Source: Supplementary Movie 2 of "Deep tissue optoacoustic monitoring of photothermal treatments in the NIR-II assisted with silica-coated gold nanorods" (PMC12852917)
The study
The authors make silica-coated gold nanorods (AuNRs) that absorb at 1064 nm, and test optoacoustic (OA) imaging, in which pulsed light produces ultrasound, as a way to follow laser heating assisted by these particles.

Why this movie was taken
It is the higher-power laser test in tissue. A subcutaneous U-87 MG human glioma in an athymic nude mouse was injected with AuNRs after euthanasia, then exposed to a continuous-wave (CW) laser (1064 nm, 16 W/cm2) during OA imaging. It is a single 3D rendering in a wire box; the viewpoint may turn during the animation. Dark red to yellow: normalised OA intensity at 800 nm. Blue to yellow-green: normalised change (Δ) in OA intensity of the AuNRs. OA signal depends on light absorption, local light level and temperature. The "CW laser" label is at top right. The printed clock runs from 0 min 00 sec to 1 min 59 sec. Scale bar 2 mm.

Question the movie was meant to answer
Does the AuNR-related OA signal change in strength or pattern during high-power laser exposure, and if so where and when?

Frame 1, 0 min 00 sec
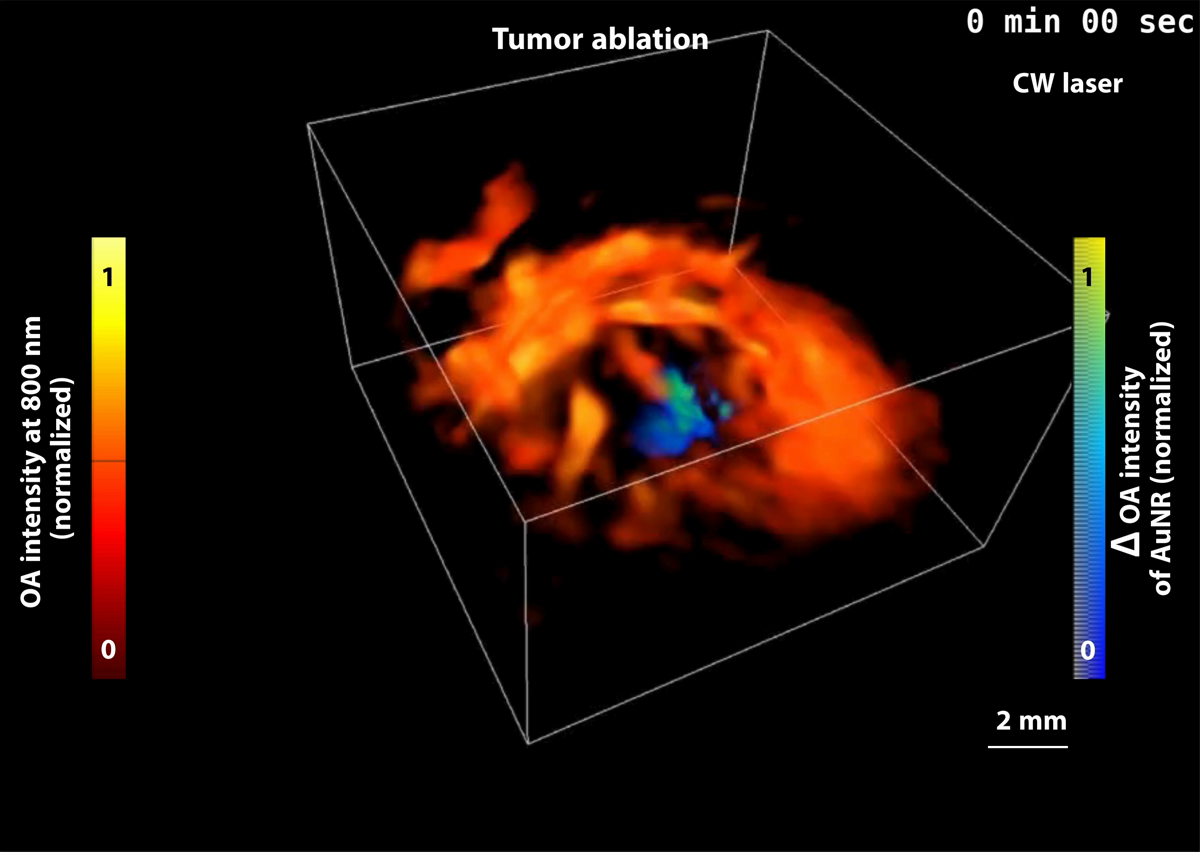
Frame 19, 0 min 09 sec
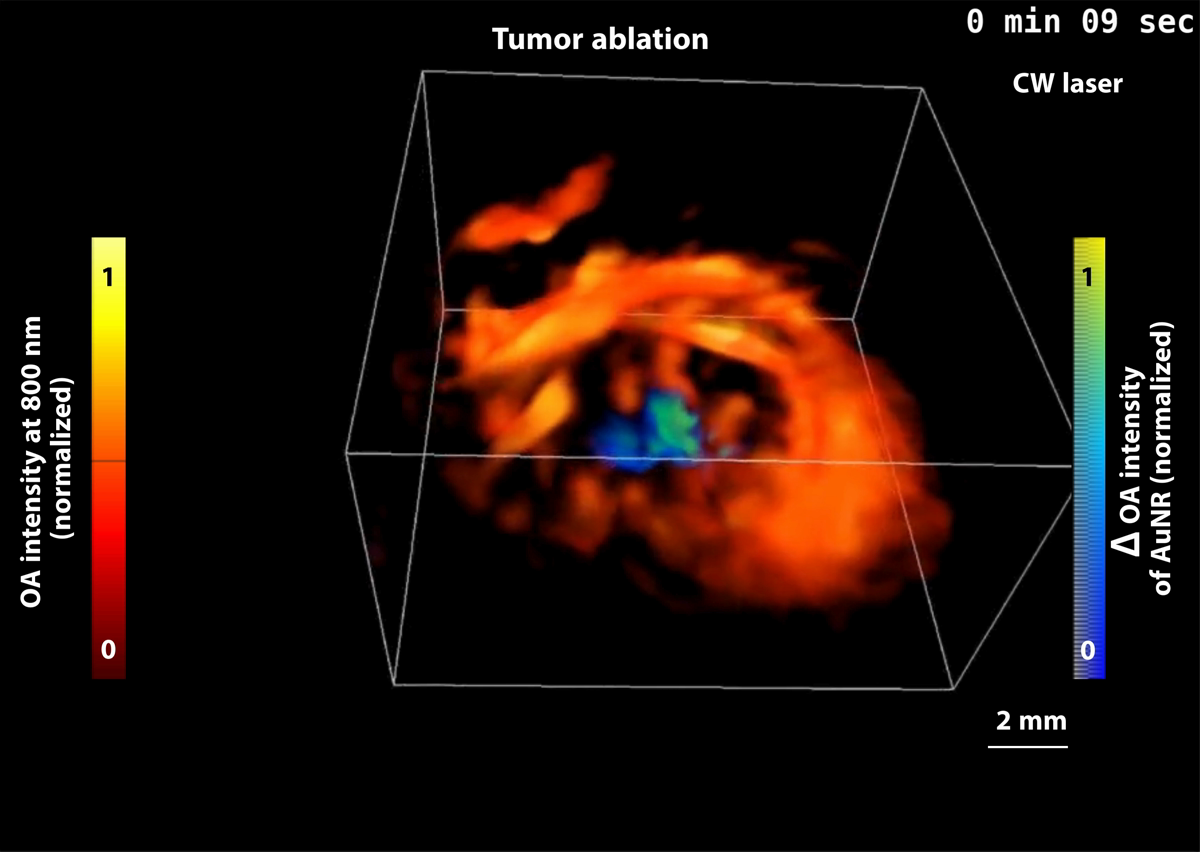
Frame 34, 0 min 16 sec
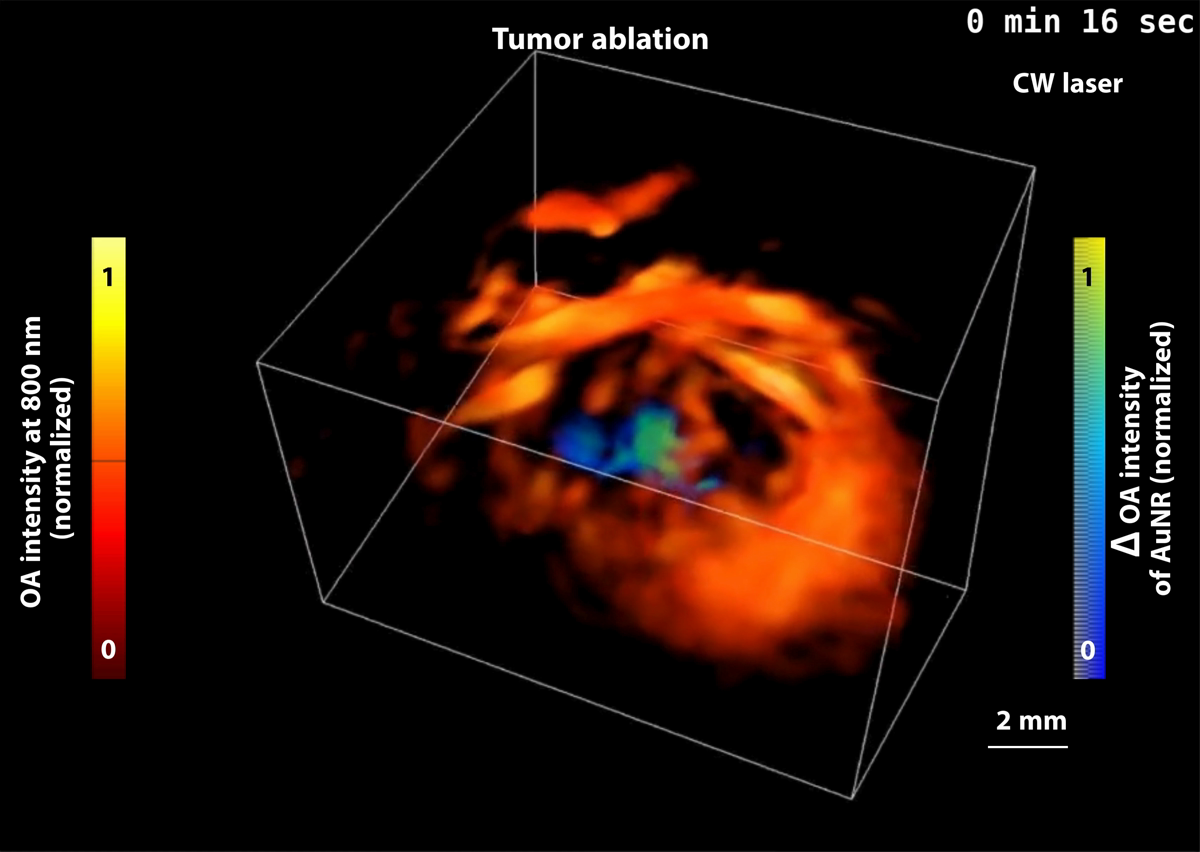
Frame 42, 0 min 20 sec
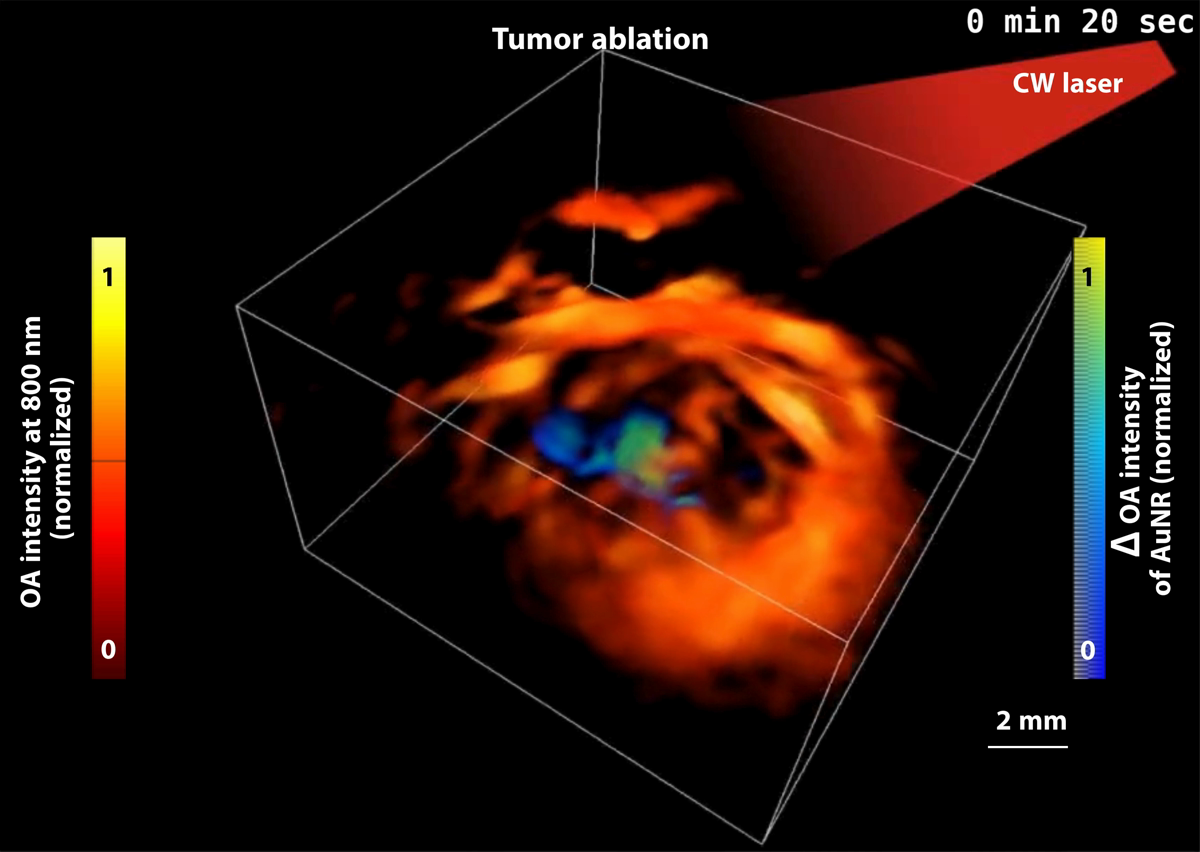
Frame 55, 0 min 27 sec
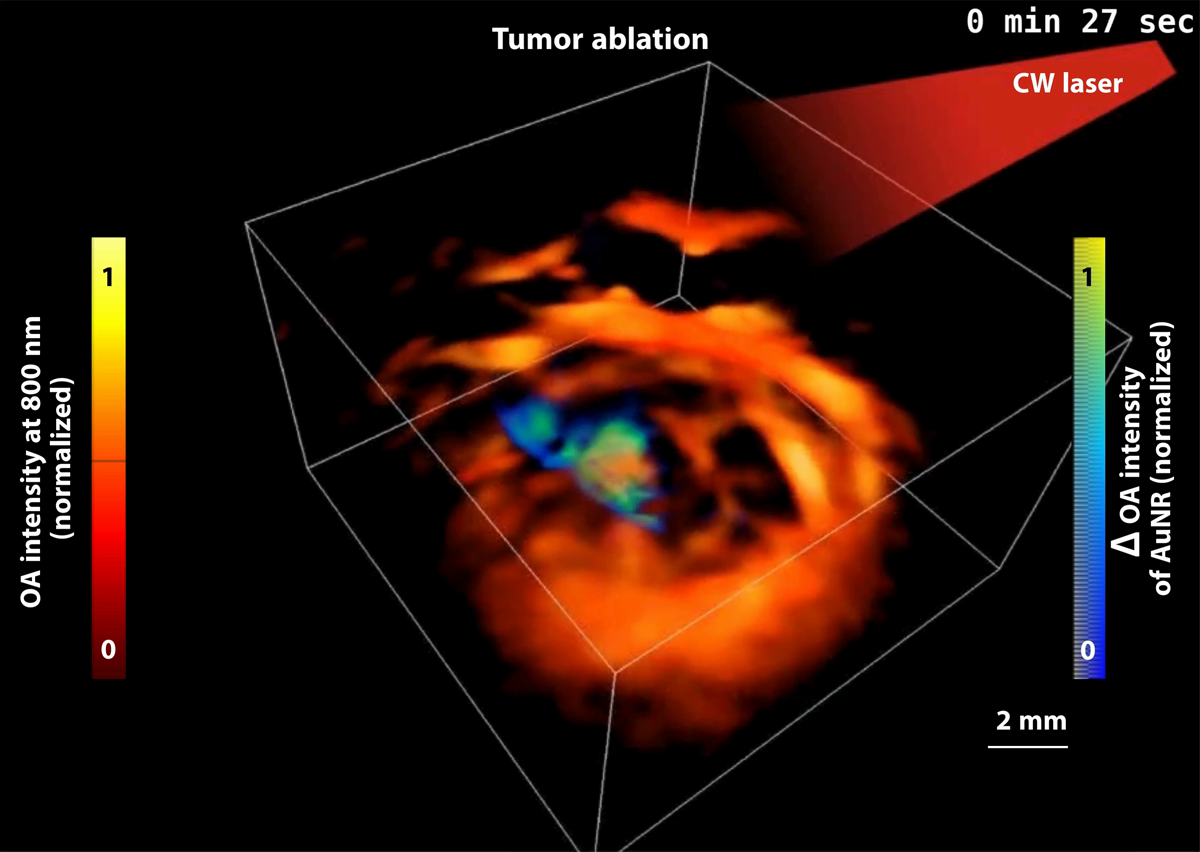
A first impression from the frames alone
Opposite lasting outcomes in two parts of one deposit: the strong ridge is depleted while the weak body is slightly raised. Frames: at nearly the same viewpoint the original mid-level ridge has become thin strands, while the once-low body has a mid-level centre and is modestly stronger. Total deposit area is little changed. Inference: a uniform change in illumination, gain or temperature cannot easily produce opposite signs in neighbouring parts. The most strongly absorbing region may have lost absorption and so stopped shadowing its neighbour, letting more light reach the body. Residual warmth or redirected light are alternatives. If unshadowing is real, photothermal heating would partly even itself out across an unevenly loaded tumour.

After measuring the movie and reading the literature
Laser heating depleted one part of nanorod deposit
In one gold-nanorod deposit in one mouse tumour, the brightest part had lost much of its signal 47 seconds after strong laser heating while the neighbouring dimmer part looked modestly brighter; the cause is untested, and local damage plus leftover warmth is a simpler account than one part ceasing to shade the other.

Not tested, and not testable from this rendering: signal in fixed volumes, signal after full cooling, spectra, and microscopy of each part. The cause therefore stays open. The finding rests on one deposit in one animal and one pair of views; the other movie has no exposure series.

What is seen is real. The camera makes 198 steps of about 1.8 degrees and the last frame stops one step short of the first. With both ends extrapolated to the same view, the ridge region falls in 12 of 12 measurement settings (median -40%) and the body rises in 12 of 12 (median +23%, range +9 to +31). Without extrapolation the figures are -36% and +7%. My earlier hand estimate of the body gain was too low. The gain is uneven: one core spot goes from about 0.50 to 0.63, while the second body peak, beside the ridge, does not rise. It is mostly a hue shift, with blue light up only 3.6%, so its size depends on the colour scale.

Unshadowing needs the ridge to stand between light and body, and the gain to be largest next to the ridge. Pre-laser parallax puts them about 1.4 mm apart sideways at nearly equal height (camera tilt and light axis assumed), and the nearest body peak did not gain. Both count against it. An oblique or diffuse version is not excluded.

A simpler account has two ordinary parts. The ridge was altered locally: it breaks up while the laser is on, the authors ascribe the irregular signal to coagulation and lysis, histology shows a vacuolated zone, and their average ends below baseline. Continuous-laser reshaping and clumping with falling photoacoustic signal is published for other rods. The rest may still be warm: at half the power the authors' curves stay 4-6 C above baseline nearly a minute after their peak. By their formula the lower end of the gain needs 2-3 C and the middle 6-9 C. Against this, I saw no cooling trend (imprecise), and uniform warmth should have raised the second body peak and a separate bead, which did not clearly rise. So this too is inference.

The 800 nm layer is probably a static backdrop and cannot test lighting.

The paper plots the net loss in Fig 3F but not the split; Figs 1-3 and the supplement were viewed. Its continuous-laser rod stability test was at 8 W/cm2; this loss appears at 16. Whether rods, tissue or light changed is the question worth following.

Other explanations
1) Unshadowing, about 12%. It needs the ridge upstream of the body in the imaging light, and the largest gain nearest the ridge. Geometry: an orbit fit of pre-laser views gives about 1.4 mm sideways and only 0 to -0.2 mm in height (rms 1.2-1.8 px; orthographic, camera tilt assumed), so side by side if light follows the box's vertical axis, which is assumed. Gradient: the near body peak did not rise while the farther core did. Both count against it. For: opposite signs, and the body gain survives view matching (12 of 12 settings). Diffuse sideways light, and an oblique beam as the drawn cone might suggest, are not excluded; a fluence model was not run.
2) Viewpoint, occlusion or colour scale producing the body gain, about 12%. Weaker than it first seemed, since extrapolation increases the gain; but the gain is mainly hue and only one view pair exists. It cannot explain the ridge loss.
3) Rods moved from ridge into body, about 6%. Fits the signs; no direct evidence.
4) Pulsed-laser degradation contributing to the ridge loss, about 5% as main cause. Coated rods lose about 65% in 50 s at 9 mJ/cm2 (Fig 1B). No ridge decline is seen in the 20 s before the CW laser, though the view turns.
5) Uniform change of gain or temperature alone: excluded by the opposite signs on display.

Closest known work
Nearest, PMC5646757 (passages opened): CW-irradiated gold nanorods; photoacoustic signal rises to about 50 s then falls while temperature stays high; reshaping and aggregation in solution and tumour. Same: rise, then loss under CW light. Differs: uncoated or PEG-type rods at 808 nm, photoacoustics in solution, no comparison of parts of one deposit. Left as new: an opposite-sign split inside one silica-coated rod deposit at 16 W/cm2, counted once.
PMC12852917 (source, opened): the average only.
PMC7825532 (passages opened): review of rod photodegradation under ns pulses and silica protection.
PMC10366136 (passages opened): coagulation changes tissue scattering and light distribution; no nanorods or optoacoustics.
PMC6723333 and PMC10054082 (passages opened): heating models; the passages read do not treat loss of shielding.

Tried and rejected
My first estimate of the body gain (+3 to +9% after a one-step hand extrapolation of one window) was too low; 12 settings with fitted slopes give +9 to +31%, and I replaced it. 800 nm layer as a lighting or warmth control: rejected, apparently static. Whole-movie orbit tracking: 8-11 px fit error and occlusion make sums unusable. Phase-correlation registration: inconsistent shifts. Movie 1 as control: no exposure series. Searches for unshadowing or self-limiting heating: no match, which is weak evidence of absence.

